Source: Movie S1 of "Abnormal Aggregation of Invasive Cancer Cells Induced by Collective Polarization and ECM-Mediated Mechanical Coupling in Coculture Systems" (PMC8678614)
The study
The authors mix two human breast cancer cell lines on a flat dish, cover them with a layer of Matrigel standing in for extracellular matrix, and ask how the matrix and the cells' properties affect the arrangement of the two cell types.

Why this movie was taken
It is the basic time-lapse of the coculture. Green is GFP-tagged MDA-MB-231, an invasive, motile line. Red is CellTracker Orange Red dye, marking the partner cells, most likely MCF-7, a nonmetastatic line with low motility (the caption does not name the partner). Cells were mixed 1:1, grown for 18 h in a round PDMS chamber 2 mm wide, the chamber was removed, and 100% Matrigel (about 500 µm thick) was added. Single panel, seen along the vertical axis, probably by ordinary inverted fluorescence microscopy rather than confocal. The printed clock runs from 0 to 60 hr over 241 frames, so about 15 min per frame if evenly spaced. Scale bar 0.5 mm.

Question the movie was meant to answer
How does the lateral distribution of the green cells change over time in the Matrigel-covered coculture, if at all?

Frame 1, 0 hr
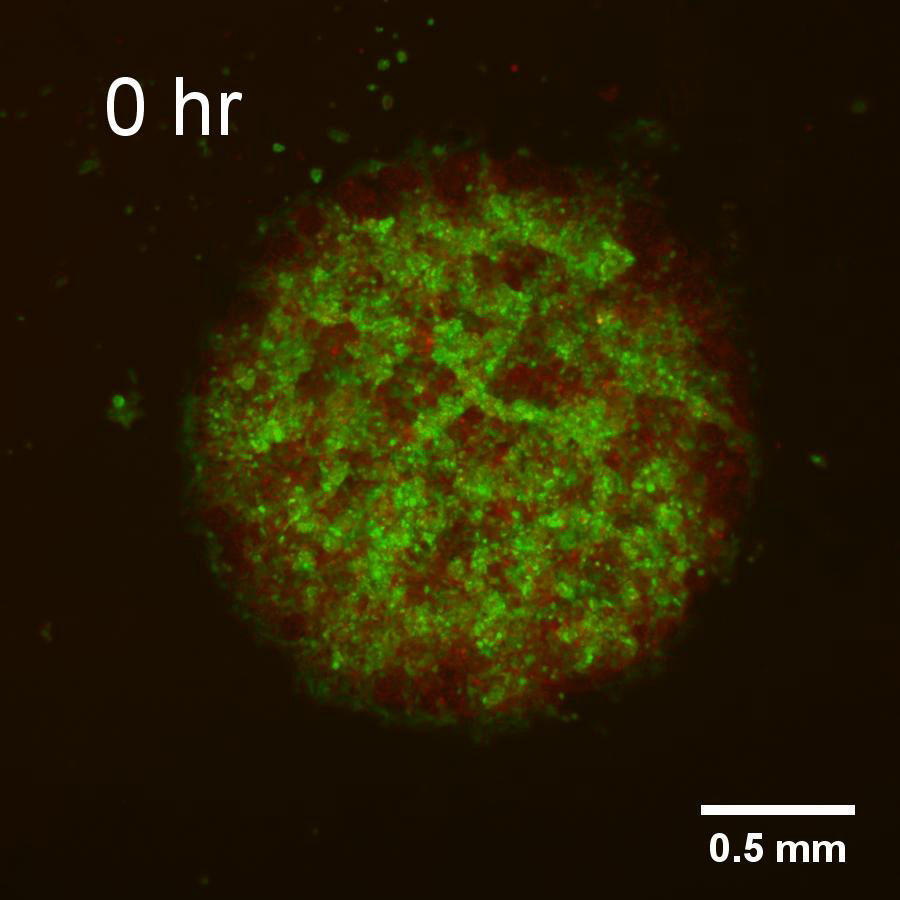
Two breast cancer lines with contrasting behaviour share one crowded island on a rigid dish, newly covered by a laminin- and collagen IV-rich gel. From other work, MDA-MB-231 cells are mesenchymal: they lack E-cadherin, hold each other weakly, and crawl using integrins and actin-driven protrusions. MCF-7, the probable partner, is epithelial, and E-cadherin junctions bind it into cohesive, slow-moving clusters. Matrigel gives the upper and outer faces of the island a new adhesive surface, so the arrangement could now depend on cell-cell adhesion, cell-matrix adhesion and motility together. The MDA-MB-231 cells might escape outward, gather inside, or stay mixed.

At the start the two lines are mixed across the island, but not cell by cell. GFP-expressing MDA-MB-231 cells form patches and branching strands around compact pockets of dye-labelled partners, so some local sorting probably occurred during the 18 h before the gel. MDA-MB-231 cells reach nearly everywhere, including the centre, while partner-rich clusters occupy much of the rim, with only a faint, patchy GFP fringe beyond them. A few stray cells lie outside. Because the view sums signal through depth, overlapping labels may mean stacked cells, and the frame cannot show which line lies on top.

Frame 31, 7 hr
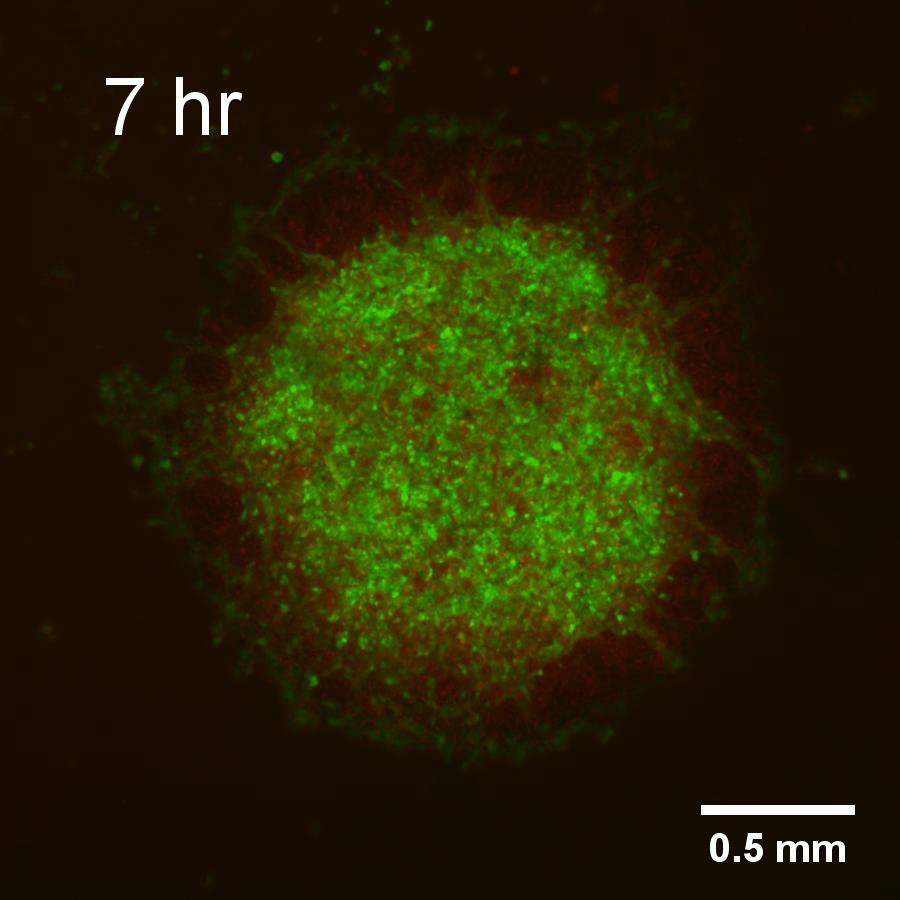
The MDA-MB-231 cells are gathering inward while the partner cells stay behind as a broadening rim. Over 7 h the dense GFP domain narrows from roughly 1.6 to 1.4 mm across, yet the island's outer limit creeps outward by about 40 µm, so the whole coculture is not simply shrinking.

For about the first 2 h the domain hardly narrows: the patches and strands loosen and GFP cells fill in over or between most inner partner pockets. Retraction from the rim then sets in and runs steadily at about 25 µm/h in diameter. The pockets' fading probably means MDA-MB-231 cells are moving above them toward the gel, though this projected view cannot prove it.

Peripheral patches shift inward together, and thin GFP strands span the rim to a faint outer fringe. This suggests mechanically linked cells, probably pulling through integrins and actomyosin on one another and on shared Matrigel. Directed crawling, or partner cells spreading outward beneath them, could also contribute. The fringe itself has advanced outward, so a minority is not joining the centre.

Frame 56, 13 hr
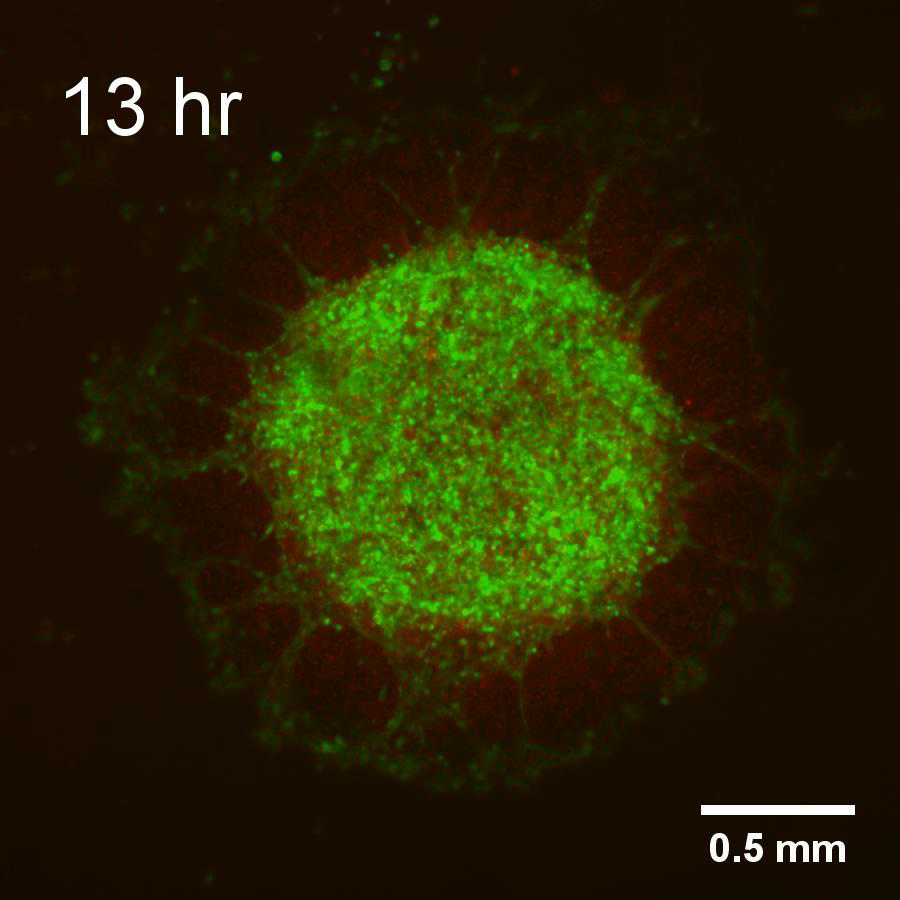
The MDA-MB-231 cells keep gathering for most of this interval and slow only near its end. Their dense domain narrows from about 1.4 to 1.3 mm, still losing some 20-25 µm of diameter per hour until about 12 hr and roughly half that afterwards. The ragged margin becomes smooth and round, and GFP along it rises from slightly dimmer than the centre to slightly brighter. Loosely scattered cells on the lower side are mostly drawn in, though some still lag there. Because the margin brightens relative to the centre, this probably reflects crowding or stacking at the boundary.

The strands crossing the partner rim become straighter and more radial, as expected if they carry tension between the core and the outer fringe. That supports mechanical linkage, through cell-cell contacts, pulled matrix or both, although cells elongating along aligned matrix could look similar. With weak intrinsic cohesion, MDA-MB-231 cells probably round up largely by contracting against shared Matrigel.

Meanwhile the fringe edges outward by up to about 0.1 mm, and the partner rim widens. Separation remains incomplete: one central partner pocket fades, but partner dye still shows among the gathered cells.

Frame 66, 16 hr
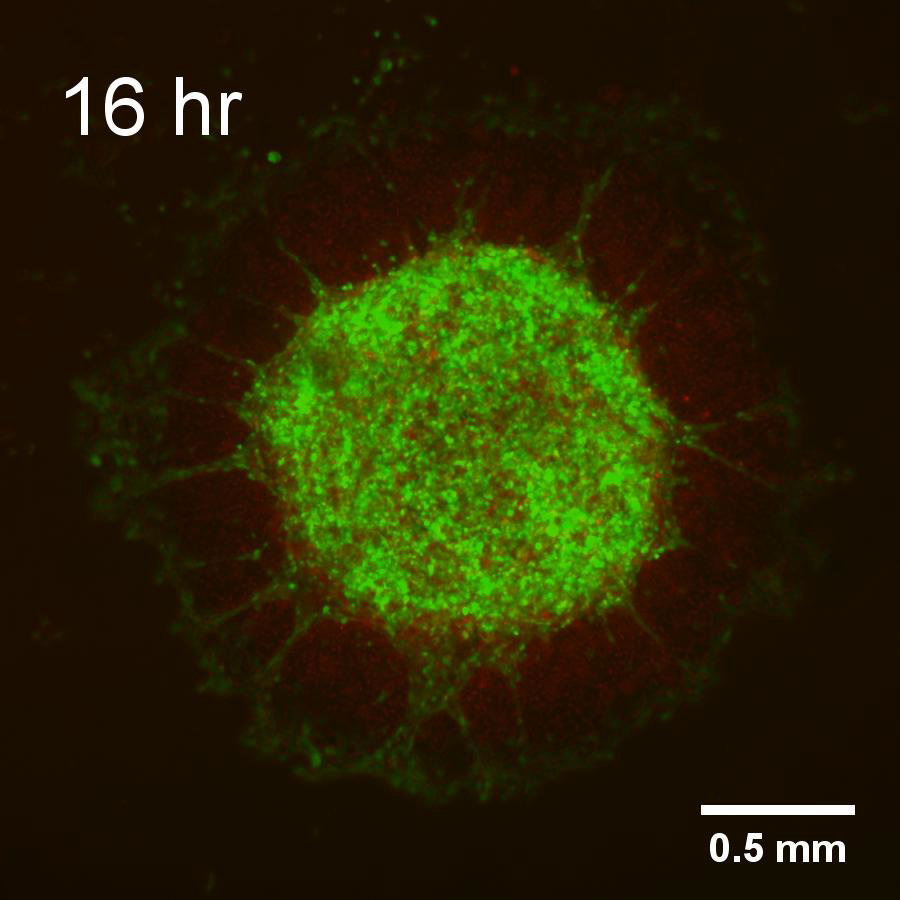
The MDA-MB-231 core is slowing toward a standstill and increasingly reorganises in place. It loses only about 10 µm of diameter per hour, less than half its pace of the previous hours, with the edge drawing in chiefly along the upper side, so it stays near 1.3 mm across. GFP brightens in patches near the margin relative to the centre, probably as cells crowd or stack there.

The margin becomes more angular: fairly straight edges run between corners where strands join. That shape fits a contractile sheet held at discrete anchors, so it strengthens the case for tension. Several thin strands at the top and upper right fade or shorten to stubs, while lower ones merge into thicker branches. Weak links are probably detaching as cells retract or gather onto sturdier tracks, though thinning below detection is possible.

The outer fringe still creeps outward in places, so the remaining strands span cells moving apart. Partner dye persists within the core, so inward gathering has slowed before sorting is complete.

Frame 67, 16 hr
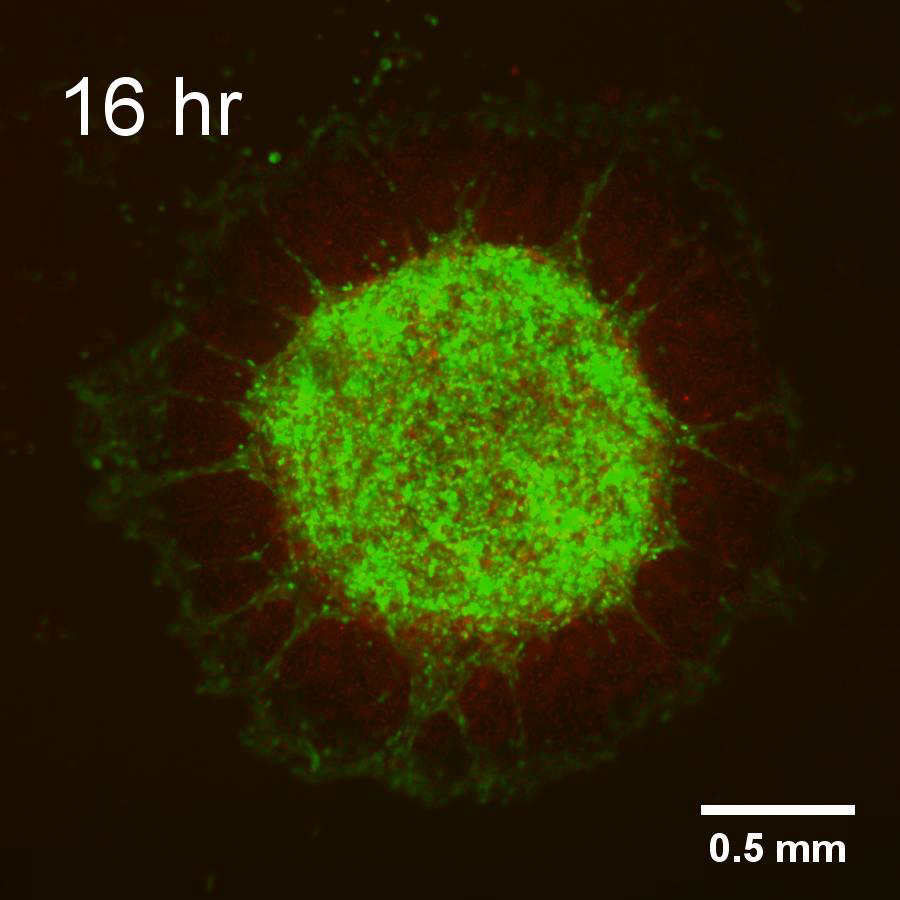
The coculture is essentially holding its arrangement over this interval, which is under an hour by the clock. The MDA-MB-231 core stays about 1.3 mm across, and the same strands meet the same corners, with no clear shift in the fringe. That is consistent with a near balance between contraction in the core and resistance from its anchors and neighbours, though so short an interval cannot separate balance from slow movement.

GFP brightens by roughly a tenth across the whole core at once, while its patches keep their positions and sharpness and the outline does not shrink. The partner dye within the core rises by about as much, so a change in exposure or display is likelier than new GFP, cell pile-up or refocusing.

The margin brightens no more than the centre in this step, so it does not bear on the marginal crowding inferred before, which was a slower gain of the margin over the centre. Some faint upper strands and fringe cells are also clearer, so part of the earlier strand fading may have been loss of detection rather than detachment.

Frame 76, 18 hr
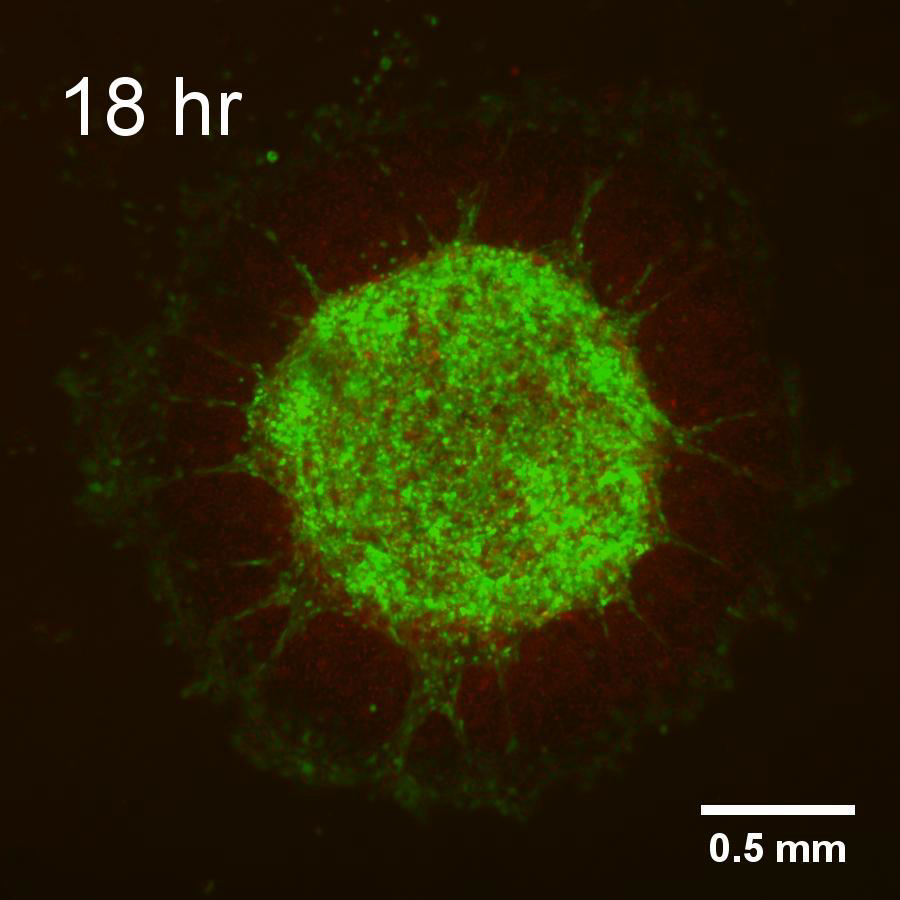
The MDA-MB-231 core remains nearly stalled, with only local tightening along its margin. It stays close to 1.3 mm across while its lower-right edge draws in by several tens of micrometres, leaving a strand trailing from the retreating corner. Most other strands still meet the core at the same places, which fits contraction held by persistent anchors. Along the left margin, some cells appear to line up parallel to the edge, probably along circumferential tension, though crowding could also align them.

Several strands now fade before reaching the outer fringe, especially at the lower left, while the fringe becomes fainter and edges outward at the left and bottom. The outer cells may be spreading apart and losing their links to the core. GFP also dims across the core without matching rearrangement, so focus or exposure could account for part of this apparent thinning. Partner dye persists within the core, so sorting remains incomplete.

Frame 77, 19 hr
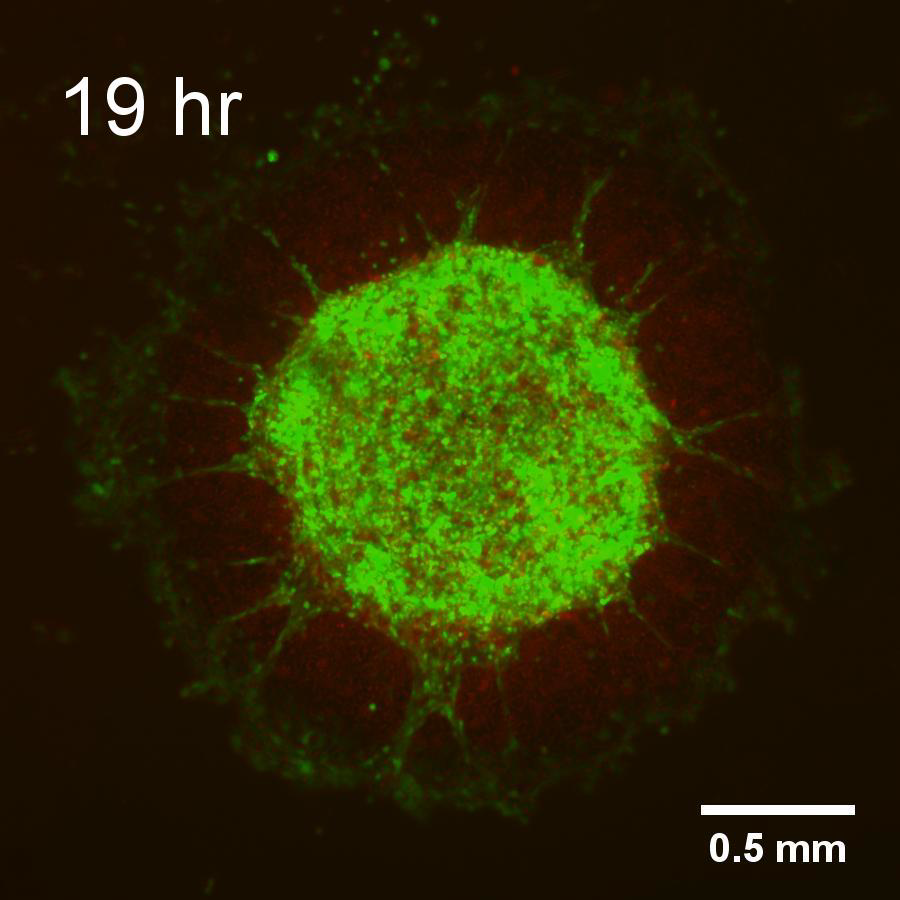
The coculture holds its arrangement over this short interval. The MDA-MB-231 core stays about 1.3 mm across, the same strands meet it at the same corners, and the outer fringe shows no clear advance. Persistent corners with little inward movement remain compatible with contraction held by anchors, although a stalled or very slowly moving core would look the same.

GFP brightens across much of the core while its patches keep their places, reversing the dimming of the previous interval. Such a reversible change without rearrangement points to focus or exposure, not to new crowding or GFP synthesis. Even with the brighter signal, several lower-left strands still fade before the fringe, which slightly favours real thinning or lost links there over poor detection alone. Partner dye still shows between the GFP cells, so the core is still mixed, at least in projection.

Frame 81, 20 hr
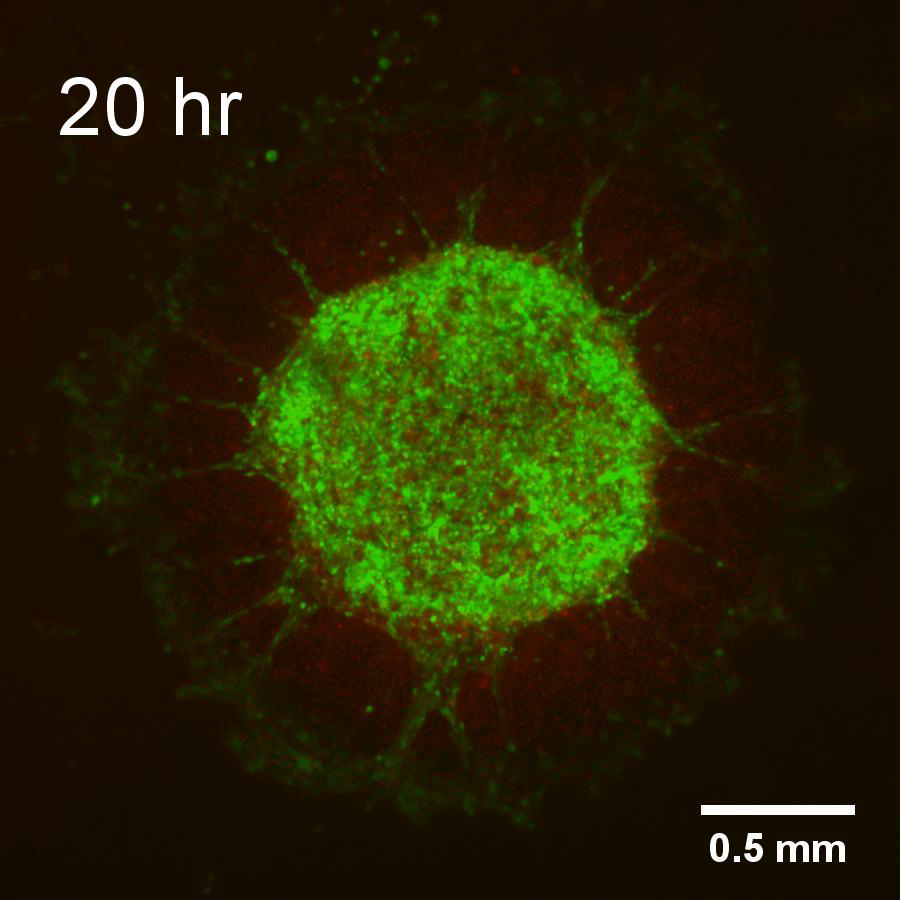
The coculture again holds its arrangement over about an hour, so the slow phase continues. The MDA-MB-231 core stays about 1.3 mm across, and its main strands still join it at the same corners. At most, the faint GFP fringe edges outward by a few tens of micrometres on the left. That would be a plausible hourly distance for crawling MDA-MB-231 cells, but it is close to what such a dim edge can resolve.

GFP dims across core, strands and fringe together while its patches keep their places, so focus or exposure explains this better than cells dispersing or losing GFP. Several thin strands, such as those at the lower right, look shorter, but under this dimming that cannot be read as detachment. Partner dye is easier to see between GFP cells in the core, probably because less GFP masks it rather than because partner cells have moved in.

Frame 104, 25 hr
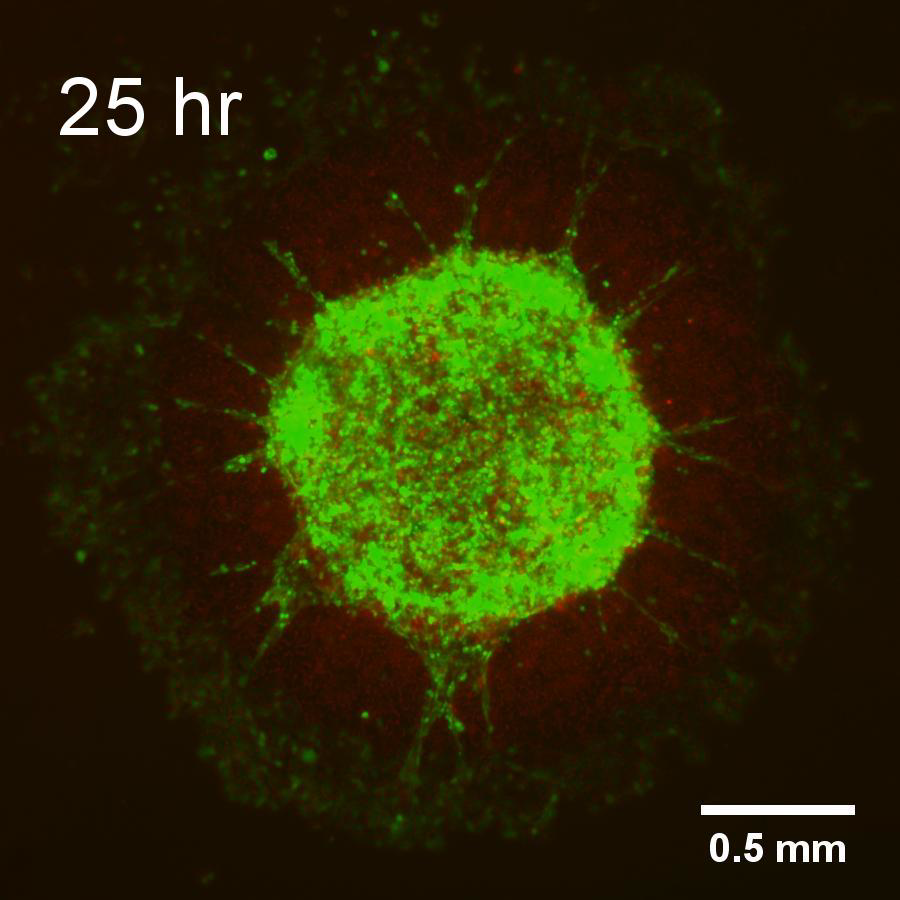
The MDA-MB-231 core tightens only very slowly, while its cells are probably building a denser band along the margin. It narrows from about 1.3 to 1.25 mm over 5 h, mostly at the left and lower edges, while marginal GFP climbs from about 1.3 to 1.5 times the central level. Exposure or focus may add to the late overall brightening, but the steady gain of margin over centre supports marginal crowding or stacking.

Several strands now end within the partner rim, some in bright knots, even though GFP is brighter. This favours real loss of links to the fringe, with cells bunching as they pull in. The lower-left and bottom strands persist as thicker bundles. Because the core tightens little as links thin, packing and adhesion within it may resist contraction more than the strands do.

The sparse fringe advances roughly 0.05–0.1 mm, consistent with outward crawling. Partner dye still marks the core's interior.

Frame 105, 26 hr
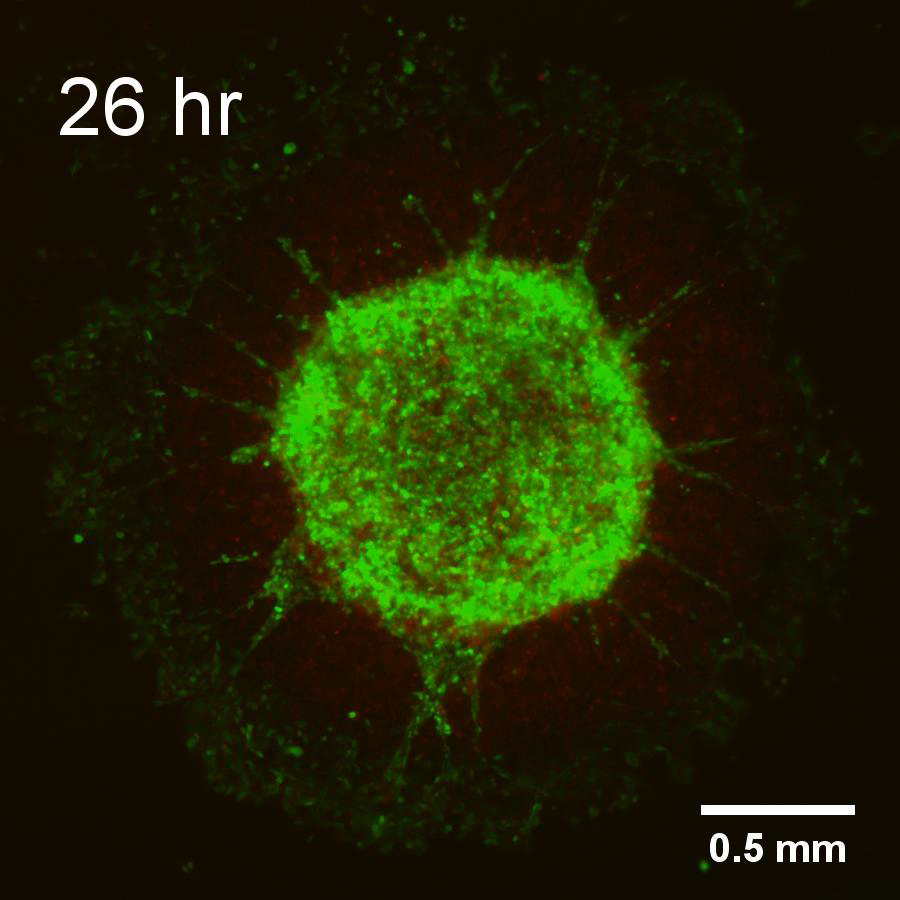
The coculture holds its arrangement over this short interval, about 15 min if the frames are evenly spaced: the MDA-MB-231 core stays about 1.25 mm across, the same strands join the same corners, and the fringe makes no clear advance. Core, strands, fringe and distant stray cells all turn clockwise together by about 3°, so the dish was probably repositioned; this is not collective rotation of the cells.

Focus seems to have changed too, because fringe cells sharpen while cell-scale detail in the core barely changes. Many fringe cells now appear as separate, elongated bodies, fitting mesenchymal cells crawling individually rather than a cohesive sheet. A thick core keeps some layer in focus wherever the plane lies, so this would fit a core stacked deeper than the thin fringe, though this view cannot measure it.

GFP, partner dye and the cell-free background all dim together, so the fainter partner dye reports new imaging settings, not lost cells or dye. The margin still outshines the centre, modestly supporting a thicker marginal band, and partner dye persists within the core.

